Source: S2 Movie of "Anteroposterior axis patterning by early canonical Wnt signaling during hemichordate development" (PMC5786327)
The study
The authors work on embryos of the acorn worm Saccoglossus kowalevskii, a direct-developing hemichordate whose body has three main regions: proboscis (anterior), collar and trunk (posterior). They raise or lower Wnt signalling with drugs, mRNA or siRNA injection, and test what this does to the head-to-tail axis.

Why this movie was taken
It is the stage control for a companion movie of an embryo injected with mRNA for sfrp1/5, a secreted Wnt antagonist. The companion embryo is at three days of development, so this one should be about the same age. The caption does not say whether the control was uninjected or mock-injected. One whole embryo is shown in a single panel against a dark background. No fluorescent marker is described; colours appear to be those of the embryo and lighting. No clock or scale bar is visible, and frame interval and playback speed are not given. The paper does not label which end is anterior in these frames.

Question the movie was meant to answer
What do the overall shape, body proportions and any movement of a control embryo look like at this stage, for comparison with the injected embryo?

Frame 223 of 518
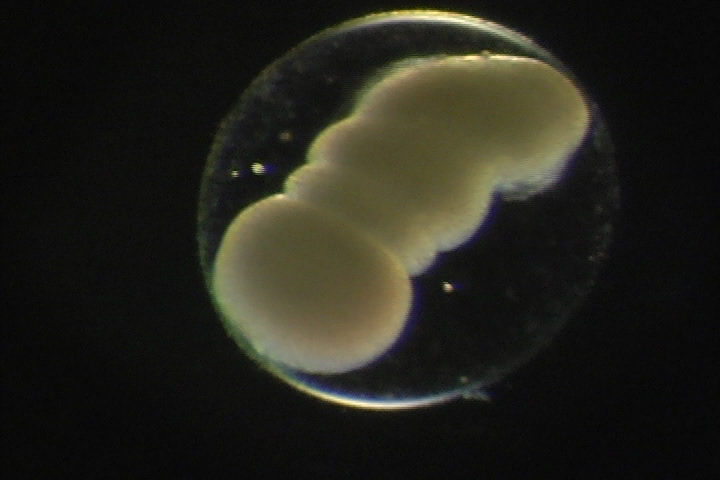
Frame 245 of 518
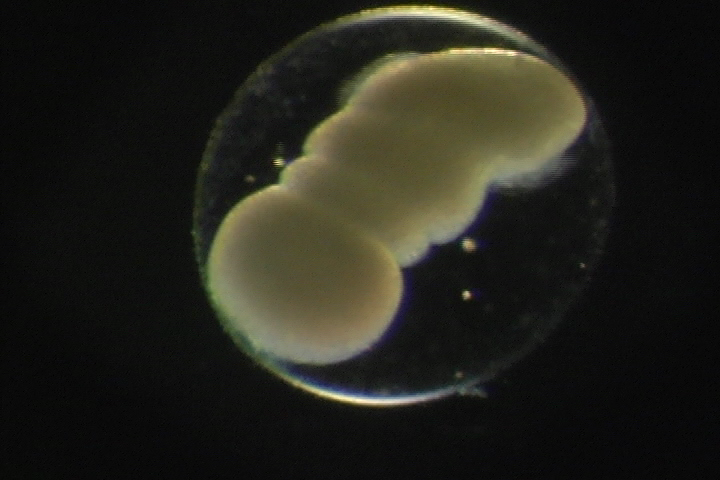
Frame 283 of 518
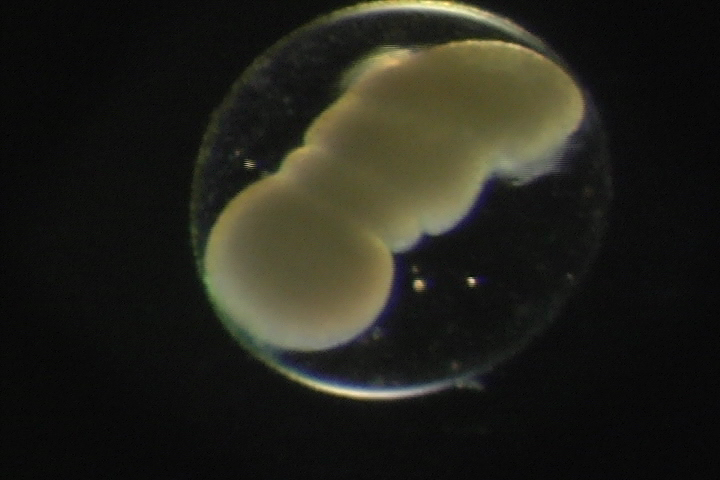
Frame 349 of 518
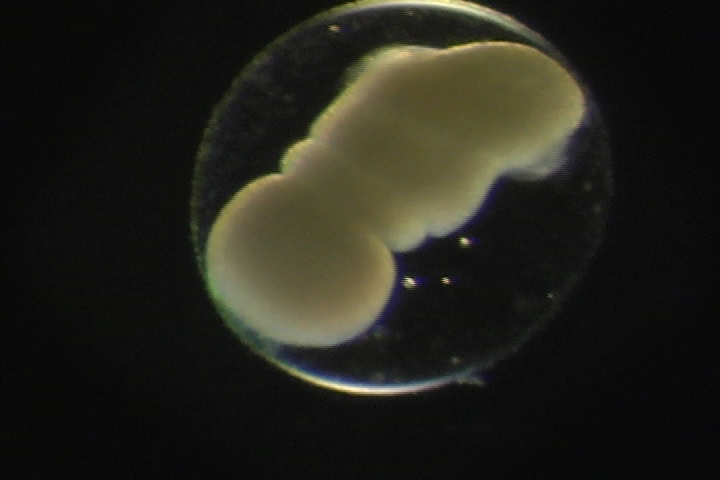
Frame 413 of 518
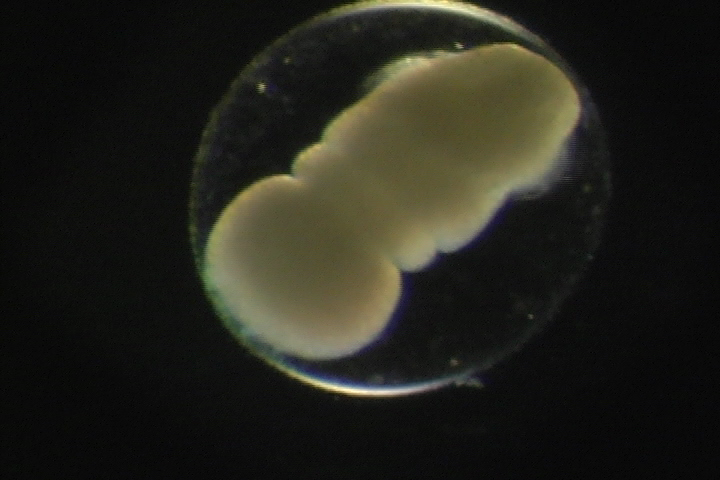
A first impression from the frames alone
Fluid near the collar may swirl around the body in the same sense as the roll, but faster. Seen: near frames 236-245 a soft-edged particle crosses the near face toward the trailing flank, the way the surface is rolling. My notes put it at least twice as fast as the surface marks. Seen: three particles bunch at the trailing-flank groove near 384 and are gone by 399, and a clump of at least two bodies appears at the leading-flank groove near 509. If they are the same particles (inference, identity not shown), they went round the far side in about 110-125 frames, against about 228 for half a body turn, again about twice roll speed. Established: cilia that push fluid one way drive the body the opposite way, so faster co-rotating fluid is not the simple signature of cilia that drive the roll. Inference: collar cilia may oppose a roll driven elsewhere, perhaps by the telotroch, or the particle may only have been pulled sideways into the eddy.

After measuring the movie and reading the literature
Debris drifts with a rolling worm embryo
In one acorn worm embryo, specks in the egg fluid drift round the body the way it rolls, but their apparent extra speed can be accounted for by a head-to-tail eddy and by height above the surface, so a true lead over the roll is not shown.

What cannot be settled comes first: the movie gives no particle depth, no identity behind the opaque body and no test of cilia, so true angular speed and cause stay open. This is one embryo.

A three-day acorn worm embryo rolls about its long axis in its capsule. With frames aligned to the capsule its pose recurs every 456-458 frames, perhaps 15 s if the video is real-time, as the interlaced fields suggest. The first reader saw particles go round with the roll, apparently twice as fast or more.

The sightings are real. In 5 of 5 followed near-face segments the particle moves with the roll and outpaces the expected rigid surface in pixels, by 1.3 to 7.4 times. Bunched particles leave one groove by about frame 396 and a clump emerges on the other flank at 508-512.

What the speed means is less clear. Beside the collar the debris loops, headward away from the body and tailward close to it, with one sense of turning per flank: 9 of 9 turning tracks on the right, 6 of 7 on the left. The reader's own particle runs straight into such a loop and comes back, with a net drift of only 0.37 px/frame. I tested whether the loop's outward leg, seen near the limb, yields the dashes. It does for the two fastest segments, both moving tailward, one only at the top of the range. It does not for two of the three slower segments, which move headward, where flank particles show almost no outward motion; the third is marginal. Those three turn at 1.0-1.5 deg/frame if at the surface, faster than the roll's 0.79, but at 0.6-0.9 if 1.5 body radii out. Headward flow of their speed is found at about that height on the flank, so I lean to height; that is inference.

The hidden-side passage may be offset by long stays in the flank pockets: a clump regathers on the left about one turn after the first, though the two scenes differ. Carriage in the wider fluid gap is only partly borne out, in 15 of 22 time bins.

So co-rotation is seen; a lead over the roll is possible but not shown, and opposing collar cilia are untested. The companion movie does not roll steadily. The source paper uses these movies for body shape; Figs 4 and 10 and S1 Text show no flow. The nearest opened paper describes the cilia of this embryo, not their flow; ciliary spin with lengthwise flow is modelled in Volvox.

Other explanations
(a) Girthwise ciliary flow truly faster than the roll near the collar (the reader's main reading): about 15%. For: 5 of 5 segments go with the roll; A, B, E read 1.2-1.9x the roll rate if at the surface; the eddy test fails for B and E. Against: the lead vanishes on average at 1.5 radii; the cilia themselves are not visible at the collar.
(b) Displacement flow: the body shifts sideways about 70 px during the roll, squeezing fluid round it. About 15% as the main cause; crossings f162-256 follow the mid-movie gap switch, but 15 of 22 bins is weak and no flow was modelled.
(c) Passive drag by the rolling surface with no eddy: under 5%; the loops exclude it as the whole story.
(d) Tracking noise, surface texture or splicing: under 2% for C and D (amplitudes 25 and 9; threshold 1.3), about 10% for faint A and B.
(e) Separately, the vanished and emerging clumps may be different particles: about 40%; if so the 114-130 frame transit says nothing.

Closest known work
Nearest opened: PMC4081662 (passages), S. kowalevskii development by electron microscopy: multiciliated telotroch round the animal, single cilia on the remaining ectoderm. Same: species and the cilia that could drive roll and eddy. Differs: passages give no flow or rotation. What is left as new: debris paths and a roll rate for one embryo in its capsule.
PMC5070036 (passages), squirmer model of Volvox: mainly lengthwise beat at an oblique offset gives swimming plus spin at zero net torque. Same: lengthwise flow with some swirl. Differs: alga, open water.
PMC7017327 (listed in a check, not opened): review of ciliary locomotion.
Rotation of encapsulated snail and ascidian embryos is recalled from memory only; searches found no openly licensed flow measurement.

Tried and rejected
Whole-frame linking gave 526 tracks, mostly edge noise; replaced by a body mask and seeded following with a random-start null. Segment F (f292-322) was lost. Right-flank loop period from total turning (58 frames) is inflated by short tracks; kymograph spacing was used. My first draft explained all five dashes by the eddy's outward leg; a check upheld that for C and D but not for B and E. It also claimed the swarm follows the wide gap; the count is 15 of 22 bins, so that was weakened.

